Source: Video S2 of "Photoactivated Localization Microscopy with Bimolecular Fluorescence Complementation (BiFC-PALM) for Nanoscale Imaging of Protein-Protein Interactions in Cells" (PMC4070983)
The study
The authors split the photoactivatable red fluorescent protein PAmCherry1 into two non-fluorescent fragments, RN and RC, and fuse each to one of two candidate partner proteins. If the partners bind, the fragments can rebuild a fluorescent protein, which is then imaged one molecule at a time.

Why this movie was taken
It is the live-cell tracking part of the work. U2OS cells express RN-KRas G12D (an active Ras mutant) and CRaf RBD-RC (the Ras-binding domain of CRaf). The membrane next to the coverslip is lit by total internal reflection at 37°C, with 561 nm excitation and weak 405 nm light (2.5 W/cm2) that switches on a few molecules at a time. Single greyscale panel; bright spots are fluorescence from rebuilt PAmCherry1, and yellow circles mark molecules being tracked by the software. Time resolution 50 ms; 200 frames (about 10 s if every frame is one exposure, which is not stated). No clock or scale bar; the tracking text implies about 125 nm per camera pixel, but whether the file keeps that scale is not stated.

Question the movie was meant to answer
How do individual tagged Ras/Raf complexes behave over time at the membrane of a living cell?

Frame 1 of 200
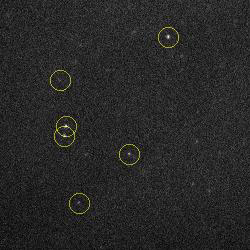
KRas G12D sits on the inner face of the plasma membrane, held by a farnesyl tail and a positively charged stretch. The G12D mutation blunts GTP hydrolysis, so Ras stays mostly in the GTP-bound form that the CRaf RBD recognises. The RBD construct is probably recruited from the cytosol. When the two bind, RN and RC can refold into PAmCherry1, which matures dark and fluoresces only after 405 nm activation. In most BiFC systems this refolding is effectively irreversible, so a spot marks a pair that met earlier and is now locked together; losing it would more likely mean bleaching, blinking or leaving the evanescent field than Raf letting go. The movie can therefore probe how complexes move, whether they diffuse freely, slow down or become confined, but not how long natural binding lasts.

At the start, only a sparse subset of complexes is lit at the basal membrane. Six are being tracked, from one bright, compact spot to some barely above background, and a few faint unmarked spots may be further molecules. Dim ones may have emitted for only part of the exposure, or blurred by moving. Two complexes lie close together yet remain resolved, which alone does not show clustering. Mobility cannot yet be judged.

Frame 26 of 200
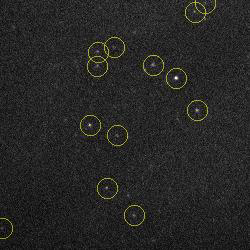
Lit complexes turn over quickly while the membrane draws on a largely dark pool, and some can already be followed as they move or stay put. Six to ten were tracked through frame 18 and twelve at frame 22; the count then dips to eight at 23 and jumps to thirteen, where it stands now. The weak 405 nm light probably switched on more rebuilt PAmCherry1 by chance. BiFC pairs mature over minutes or longer, so this rise is unlikely to report new Ras-Raf binding.

A bright complex near the original close pair travels about 1.5 µm across the left membrane from frame 12 to 19, roughly 0.35 s if each frame is one exposure and the file keeps 125 nm per pixel. Its steps stay under 0.5 µm per frame, as expected of KRas diffusing at up to about 1 µm²/s, the fast state found for KRas G12D in U2OS cells (PMC7060040). By contrast, a bright upper-central complex holds one spot from frame 19 to 25, straying by less than 0.1 µm, and is gone at 26. It may have bleached, blinked or left.

None of the starting spots can be matched with confidence to one now, and three faint complexes tracked together at frame 22 were gone four frames later. Mobile and nearly immobile complexes therefore share the membrane, although one molecule has not been seen to switch.

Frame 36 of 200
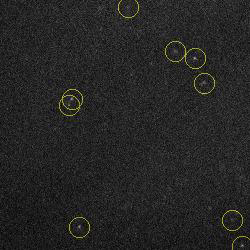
Some complexes hold nearly still for a fraction of a second, so the membrane contains a slow Ras-Raf population as well as a mobile one. The brightest complex dims sharply by frame 27, yet a spot persists in nearly the same place through frame 33, about 0.35 s if each frame is one exposure. Beside it, another spot wanders within a small area until frame 33, though this may be several molecules in turn. Near the upper-right edge, a complex already lit before frame 26 stays within about 0.5 µm until frame 34, then is gone. A third, first lit at frame 30, keeps its place through 33, shifts about 0.3 µm at 34 and is lost. KRas held in nanoclusters or by cortical actin could behave this way, but so could molecules stuck to the glass; the small drifts argue against sticking for the last two.

The dimming could be blinking, or one of two overlapping molecules bleaching.

The thirteen tracked earlier were a brief peak, not a sustained rise: the count falls to five at frame 29 and recovers to nine now, as expected from chance activation and loss. No current spot can be securely traced to frame 26.

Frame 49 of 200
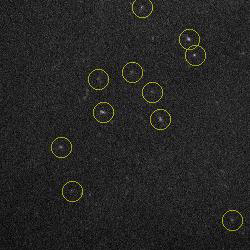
Several Ras-Raf complexes stay almost put through this interval, about 0.65 s if each frame is one exposure, which strengthens the case for a slow or trapped population. One, in the upper-right group, is lit in every frame from 36 to 49 and strays by only about half a micrometre. Another, faint and near the lower-right edge, is undetected at frames 38 and 39 but back at exactly the same place by 40, as expected of a blinking PAmCherry1 held in place. Successive molecules at one site, or molecules stuck to the glass, could look the same. A third, right of centre, wanders locally from 37 to 48 with brief gaps, so local drift and complete stillness coexist.

A complex at left flares at frame 38, dims by 40 and is gone by 43 while barely moving, so its loss is more likely bleaching or blinking than diffusion away.

In the central membrane some complexes can now be linked for several frames, including one near the centre that stays within half a micrometre from 38 to 43; others vanish too quickly, probably through both movement and photophysics.

The tracked count dips to seven at frame 40 and jumps to sixteen one frame later, with thirteen at 45 and eleven now. New activation, blinking returns and recovered missed detections could combine in such a jump; new Ras-Raf binding cannot.

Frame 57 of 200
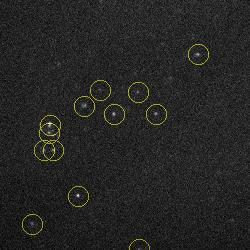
Several complexes now last long enough to link across the interval, about 0.4 s if each frame is one exposure, and they do not all move alike. The lower Ras-Raf complex of the upper-right pair drifts less than half a micrometre throughout. Its neighbour shifts about 1 µm between frames 50 and 53, then lingers until 56 and is gone at 57. A right-central complex and a left one each travel about 1 µm by 56 or 57 in short steps, which at 125 nm per pixel is ordinary diffusion at close to 1 µm²/s rather than trapping. This mix fits nearly immobile, intermediate and fast KRas side by side (three states in U2OS cells, PMC7060040), though chance handovers remain possible.

The faint lower-right complex is still at its old site: it shows there at frame 50, weakly and mostly without a circle at 51, 53 and 54, is tracked again at 55 and remains just visible at 57. It is the most fixed complex so far, and its gaps are blinking or missed detection.

Near the centre, one complex stays bright from 53 through 56 and fades at 57. Its neighbour, followed since before 49, dims at 54; a spot lit at 56 about 0.8 µm away may be the same molecule or a new one. Four tracked positions crowd the left membrane at 57, too briefly to establish a nanocluster.

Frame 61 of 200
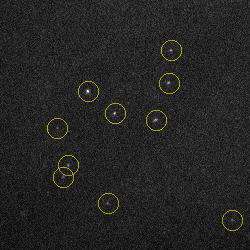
One left-central Ras-Raf complex probably goes dark as another lights nearby. It drifts about half a micrometre and is bright through frame 60; at 61 an equally bright spot lies almost a tracking-circle diameter away, about 2.4 µm at 125 nm per pixel, and the old site is empty. KRas at its fast rate of about 1 µm²/s in U2OS cells (PMC7060040) covers about 0.45 µm in 50 ms, so a sudden escape that far would need membrane diffusion more than twenty times faster. Handover fits better. Its central neighbour stays put throughout, while the right-central complex shifts by about 0.6 µm at 59 and then slows, so mobility varies over short distances.

The long-lived upper-right complex dims at frames 59 and 60 in place and is gone at 61. Bleaching or blinking is likelier than escape, since the nearest new spot is over 3 µm away. Another complex, flaring at 58 and 59, is missing at 60 and returns close by at 61, consistent with blinking. The faint lower-right complex is tracked again at 61 in exactly its old place.

The crowd on the left membrane disperses or goes dark within two frames, which argues against a stable cluster there. Tracked complexes peak at fifteen at frame 58, then fall to eight and recover to ten, so turnover remains erratic.

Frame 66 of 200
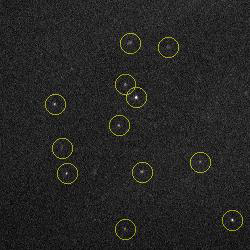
Slow and mobile Ras-Raf complexes still coexist, and the central complex is lost in place rather than seen to escape. It creeps only slightly through frame 65, dimming as it goes; at 66 a spot lies about 1.7 µm away and the old site is empty. That is several times the distance fast KRas covers in one 50 ms frame, so replacement by a newly lit molecule is more likely than release from a trap. The earlier left-central candidate cannot be followed beyond 61.

On the lower left, one complex settles from frame 63 to 66, while another just above it lingers nearby, dim and untracked at 64 and 65. Near the lower-right edge, the faint complex first seen before frame 36 is still lit in every frame from 61 to 66, straying by less than 0.1 µm. It has marked one spot, with blinks, for about 1.6 s. At 66 it brightens severalfold, perhaps because a second molecule lit there or the emitter recovered from partial darkness. An immobile domain, a bound membrane structure or sticking to the glass would all hold it this way.

The tracked count rises to twelve, falls to seven and returns to twelve. Part of that dip is missed detection: the right-central complex, for example, still shows faintly without a circle at 64 and 65. Losing a circle therefore need not mean losing the complex.

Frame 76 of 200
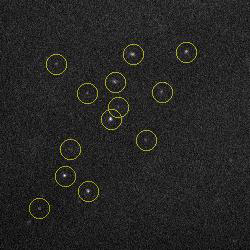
The membrane nearly runs out of lit complexes and then refills from the dark pool, while one Ras-Raf complex stays in place throughout. The tracked count falls from twelve to three at frame 73, then rises to eight at 74 and thirteen at 76. The lower-left complex, settled since frame 63, remains bright at 73, which argues against a general loss of focus or illumination. Chance bleaching and blinking, with some missed detections, probably explain the dip. That complex dims without a circle at 71 and is bright again at 73 with hardly any displacement, about 0.65 s of near-immobility in all if each frame is one exposure.

A bright central complex drifts about half a micrometre through 70 and is gone by 71, more likely dark than escaped. Its neighbour wanders locally until 71; a spot at nearly the same place at 76 could be a blink return or a new molecule.

Near the lower-right edge, the complex that had held one spot since before frame 36 goes dark after 66. The faint spot at 68 is almost 2 µm away, too far to link with confidence, and there may be a single flash at the old site at 72. Bleaching or a long blink after about 1.6 s therefore fits, and sticking to the glass is not excluded.

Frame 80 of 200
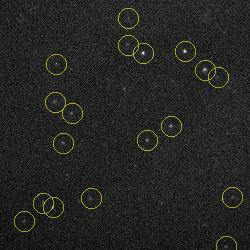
Several Ras-Raf complexes now hold still together in different parts of the membrane, so slow motion is not confined to one site. The right-central complex hardly moves through all five frames, about 0.2 s if each frame is one exposure. Two complexes at left keep their places after lighting up, one from frame 77 and the other from 78.

The upper-central site probably shows a handover rather than a jump. A spot there shifts about half a micrometre by 77 and stays put to 78; at 79 a spot lies about 1.9 µm away and stays put to 80. Even fast KRas, about 1 µm²/s in U2OS cells (PMC7060040), covers only about 0.45 µm in one frame, so one molecule going dark as another lights is the simpler reading. The upper-right complex elongates at 78 and 79, then is compact at 80, suggesting motion during exposure or a transient neighbour.

The bright central complex is gone by 78 and one at lower left by 79, each after barely moving, so both probably went dark. Four crowded detections at the top at 77 vanish by 78, too brief for a stable cluster; one fast molecule's smeared image might also be split into several. The tracked count reaches nineteen, falls to thirteen, and recovers to eighteen.

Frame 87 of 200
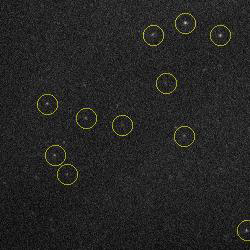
Slow Ras-Raf complexes persist on the left membrane and also elsewhere. One left-hand complex keeps its place throughout, about 0.35 s if each frame is one exposure. At 87 its circle has moved to a spot about 1.9 µm away, but a faint spot remains at the old site, so dimming beside another molecule is likelier than escape. This shows how earlier apparent releases could be handovers. The left-central complex above it holds to 85, edges slightly at 86 and is gone at 87. A third moves about 0.7 µm between 82 and 85, then nearly stops by 86, as a complex diffusing between two slow regions might.

At upper right, one complex stays close to one place through 83 and is lost by 85; its doubled detection at 81 could be two molecules or one smeared image. Its lower neighbour dims at 82, is undetected at 83 and 84, and reappears faintly from 85 to 87 within about 0.1 µm of the same spot, so blinking of a held molecule is likelier than a chance arrival. A right-central complex also holds until 83. Tracked positions fall from eighteen to eleven, as expected from chance turnover.

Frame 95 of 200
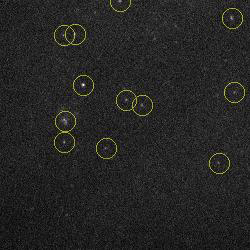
A subset of Ras-Raf complexes stays trapped or slow while the lit population around it turns over almost completely. The left-hand site whose circle jumped away at frame 87 remains lit in every frame, faint and untracked at 89 and 90, then clearer through 95. The neighbour that took its circle is gone by 88, supporting handover rather than escape. If this is one molecule, it has now held one spot, within about 0.1 µm, for about 0.9 s since frame 77, assuming one exposure per frame.

The upper-central complex stays put from 87 to 94, apart from a faint, displaced detection at 89, and is bright at 91 while only four complexes are tracked, so the dip is unlikely to be general defocus. At 95 only a faint, untracked spot lies close by. Below it at left, another complex creeps about 0.5 µm by 92, then fades or moves off. Near the lower-right corner, a faint complex flickers at one place from before 87 to 93.

At upper right, one complex keeps its place from 87 to 89 and is gone at 90. The next spots are too far off to be one frame's diffusion, so replacement is more likely than free movement. At 95 a broad, uneven spot appears just above the persistent left complex, probably overlapping molecules or motion blur; one frame cannot establish clustering. Tracking recovers to twelve.

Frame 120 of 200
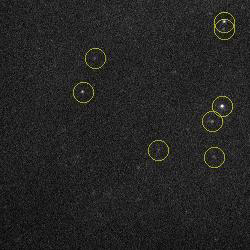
One left-central Ras-Raf complex looks as if it is captured. A dim, blurred spot moves about 0.5 µm from frame 101 to 103, then a bright one holds the same place, straying less than 0.1 µm, until 120, about 0.85 s if each frame is one exposure. It goes dark only at 105 and 110. Fast KRas, about 1 µm²/s in U2OS cells (PMC7060040), would usually travel nearly 2 µm in that time, so arrival in an immobilising domain or at a bound structure fits. Handover from a dim mobile molecule to a bright fixed one would look alike, and sticking to glass could also hold it. It is probably not the bright complex seen nearby at 95, since that site is empty at 99.

Other sites go dark and relight. A lower-right one is tracked at 107, dark from 112 to 115, and lit again in place from 116 to 120; an upper-left one is lit from 95 to 99 and again from 105 to 115. Blinking of held molecules or repeated trapping would look alike. A central place lit at 95 and again at 103 is less clear, because a complex about 1.2 µm away drifts toward it from 99 to 102.

The older left complex holds to 100, about 1.15 s after it lit, and is lost by 103. The broad spot above it is gone by 99, arguing against a stable cluster. Tracked positions swing between four or five and thirteen, ending at eight.

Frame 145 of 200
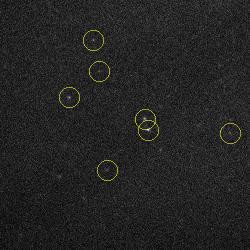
The left-central Ras-Raf complex stays held through frame 128, about 1.25 s since it stopped at 103 if each frame is one exposure, apart from brief dark frames. Its site is empty at 129, and at 130 a similarly bright spot lies about 0.9 µm away. Fast KRas could cover that in two frames, so release is possible, but bleaching beside a newly lit molecule would look the same; another spot had already lain beside it at 124. Below it, another complex stays within about half a micrometre from 122 to 133, suggesting slow diffusion or confinement in a small domain.

Three more complexes show how differently neighbours move. At lower right, one holds its place to within about 0.1 µm from 136 to 143 and is nearly dark at 144. At upper right, one shifts about half a micrometre between 137 and 141 and is gone at 142. At lower left, one that barely moves to 141 has travelled about 1 µm by 143 and is still there, faint and untracked, at 145, as a complex leaving a slow region might.

At 137 an upper-right streak lies under two overlapping circles, stays close by to 139 and is gone at 140. This fits one molecule moving during the exposure, or two close neighbours, so paired circles need not mean two complexes. Tracked positions vary between five and thirteen, without a clear trend.

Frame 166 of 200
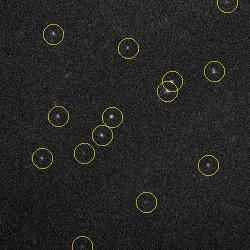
Some complexes wander within small areas while others stay completely fixed, so slow motion here is not all of one kind. A central pair at 145 becomes one elongated spot at 149 that moves in steps of a few tenths of a micrometre and stays within about 1 µm through 153, then is gone by 159. One of the pair may have gone dark. Diffusion slowed by a membrane domain or actin fence would look like this, and sticking to the glass would not.

The upper-central region shows several molecules in turn rather than one drifting complex. A dim spot keeps its place to 155. At 156 two detections lie there, by 157 a far brighter, elongated spot is over 1 µm away, and two circles appear again at 158. It is compact and bright at 159, absent at 160 and 161, and a bright spot less than 1 µm away holds from 163 to 166. Handover, with some blinking, fits best.

A lower-right complex holds its place from 152 to 157, is faint at 159, dark until 164, and back within 0.1 µm from 164 to 166, as a held, blinking PAmCherry1 or a second arrival at one trap would. Two left-hand complexes also light up and hold one spot for five or six frames between 148 and 155. Elsewhere turnover is nearly complete, with tracked positions swinging from four to thirteen and ending at fourteen.

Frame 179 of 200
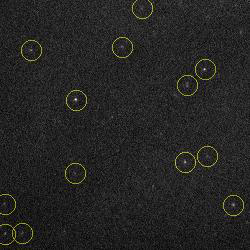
A central Ras-Raf site goes dark and relights in the same place, the clearest sign in this interval of a held complex with blinking PAmCherry1. It is bright at frames 166 and 167, barely visible and untracked at 168, undetected from 169 to 175, bright again from 176 to 178 and faint at 179. Two molecules captured in turn by one trap, or one stuck to the glass, could look the same.

Below and to its left, another complex holds its position, within about 0.1 µm, from 166 to 175, about 0.45 s if each frame is one exposure. It brightens by 170 and is lost at 176. A faint lower-central complex lights at 172 and keeps its place to the end of the interval, and an upper-left one does so from 176. At left, spots at 166, 168 and 170 lie 0.5 to 0.8 µm apart with dark frames between; if they are one molecule, that is free diffusion rather than confinement, and separate molecules are as likely.

The upper-central complex is gone by 167, so it cannot be followed further. A spot lit nearby from 174 stays within about half a micrometre and has two circles at 175, perhaps reflecting two molecules. Elsewhere turnover continues: tracked positions fall from fourteen to six, then recover to thirteen.

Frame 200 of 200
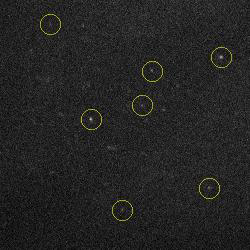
At the end of the movie a few Ras-Raf complexes are still held while most of those around them turn over. The upper-left site is occupied from 179 to 186 with brief gaps, dark from 187 to 190, then lit again in the same place, within about 0.1 µm, from 191 to 199, about 1 s in all if each frame is one exposure. At 200 it shows only a faint trace. A trapped, blinking PAmCherry1 fits, as do successive arrivals or sticking to the glass. A faint lower-central complex keeps its place to 187, and a right-central one from 186 to 190.

At lower left, a complex is lit at 186, dark for two frames, and seen about 0.7 µm away at 189; from there to 194 it stays within about half a micrometre. One molecule diffusing while dark and then slowing would do this, and so would a new molecule. Above the right-central complex, another wanders within about half a micrometre from 188 to 197, as confined or slowed diffusion would. A faint, untracked streak near the centre at 200 could be a molecule moving during exposure.

Tracked positions fall from thirteen to only three at 182, rebound to twelve at 184 and 186, and end at seven. Such rebounds mean exhaustion of the dark pool is not established. Overall, the movie supports mixed mobility, but losing one spot as another lights usually cannot be told from a single molecule's jump.

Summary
KRas G12D, anchored at the inner plasma membrane and largely GTP-bound, captures the CRaf RBD, allowing RN and RC to rebuild PAmCherry1. Weak 405 nm light then reveals a few complexes at a time from a mostly dark pool. Because BiFC is usually effectively irreversible, a disappearing spot probably reflects bleaching, blinking or departure, not unbinding.

At 50 ms per frame, about nine positions are tracked on average, with swings from three (frames 73 and 182) to nineteen (frame 77) and no lasting decline. This fits chance activation and loss, plus missed detections.

Many complexes stay lit for only one to three frames. Among those that last, some hold one spot to within about 0.1 µm: a faint lower-right one for about 1.6 s with blinks (frames 34–66), a left one for 1.15 s (77–100) and a left-central one for 1.25 s (103–128). Others wander locally or travel over a micrometre (frames 12–19).

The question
The movie answers the question partly. Linking spots frame to frame gives a mixture: nearly immobile complexes, slow ones and fast ones. If the file keeps 125 nm per pixel, which the spot width supports, apparent rates are near 0.01, 0.16 and 0.8 µm²/s. These resemble the immobile, intermediate and fast (about 1 µm²/s) states of KRas G12D in U2OS cells (PMC7060040), so the RBD-bound complex seems to move much as Ras does. The proportions are uncertain, because fast molecules blur and are lost more easily.

State changes are harder to see. Apparent escapes at frames 60–61, 65–66 and 78–79 cover 1.7–2.4 µm in one frame, and pairings that far apart are no commoner than chance, so handover between molecules is likelier. The best candidates are a capture at 101–103, a release at 128–130 and a slow complex moving off at 141–143. The movie cannot give switching rates or natural Ras-Raf binding times.

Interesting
First, sites relight in place (frames 166–179 and 186–191). About a quarter of held sites relit after at least three dark frames, against almost none at nearby control positions. In the companion recording of fixed cells about 30% did so, although its frame time is not stated. Blinking of an immobile PAmCherry1 is therefore enough to explain it; repeated capture at one trap is possible but not needed. Varying the 405 nm dose would help.

Second, a moving complex may stop abruptly and stay (frames 101–103). This could be entry into an immobilising domain; in other work KRas G12D passes through an intermediate state first (PMC7060040). Confidence is low, since handover looks similar. Sparser activation and faster imaging would test it.

Third, the long holds could be nanodomains, bound structures or glass. Locking by BiFC may itself lengthen them: BiFC between H-Ras and galectin-1 raised the immobile fraction to about 40% (PMC2916832). Comparing intact PAmCherry1-KRas G12D with and without free RBD, and disrupting actin, would separate these.

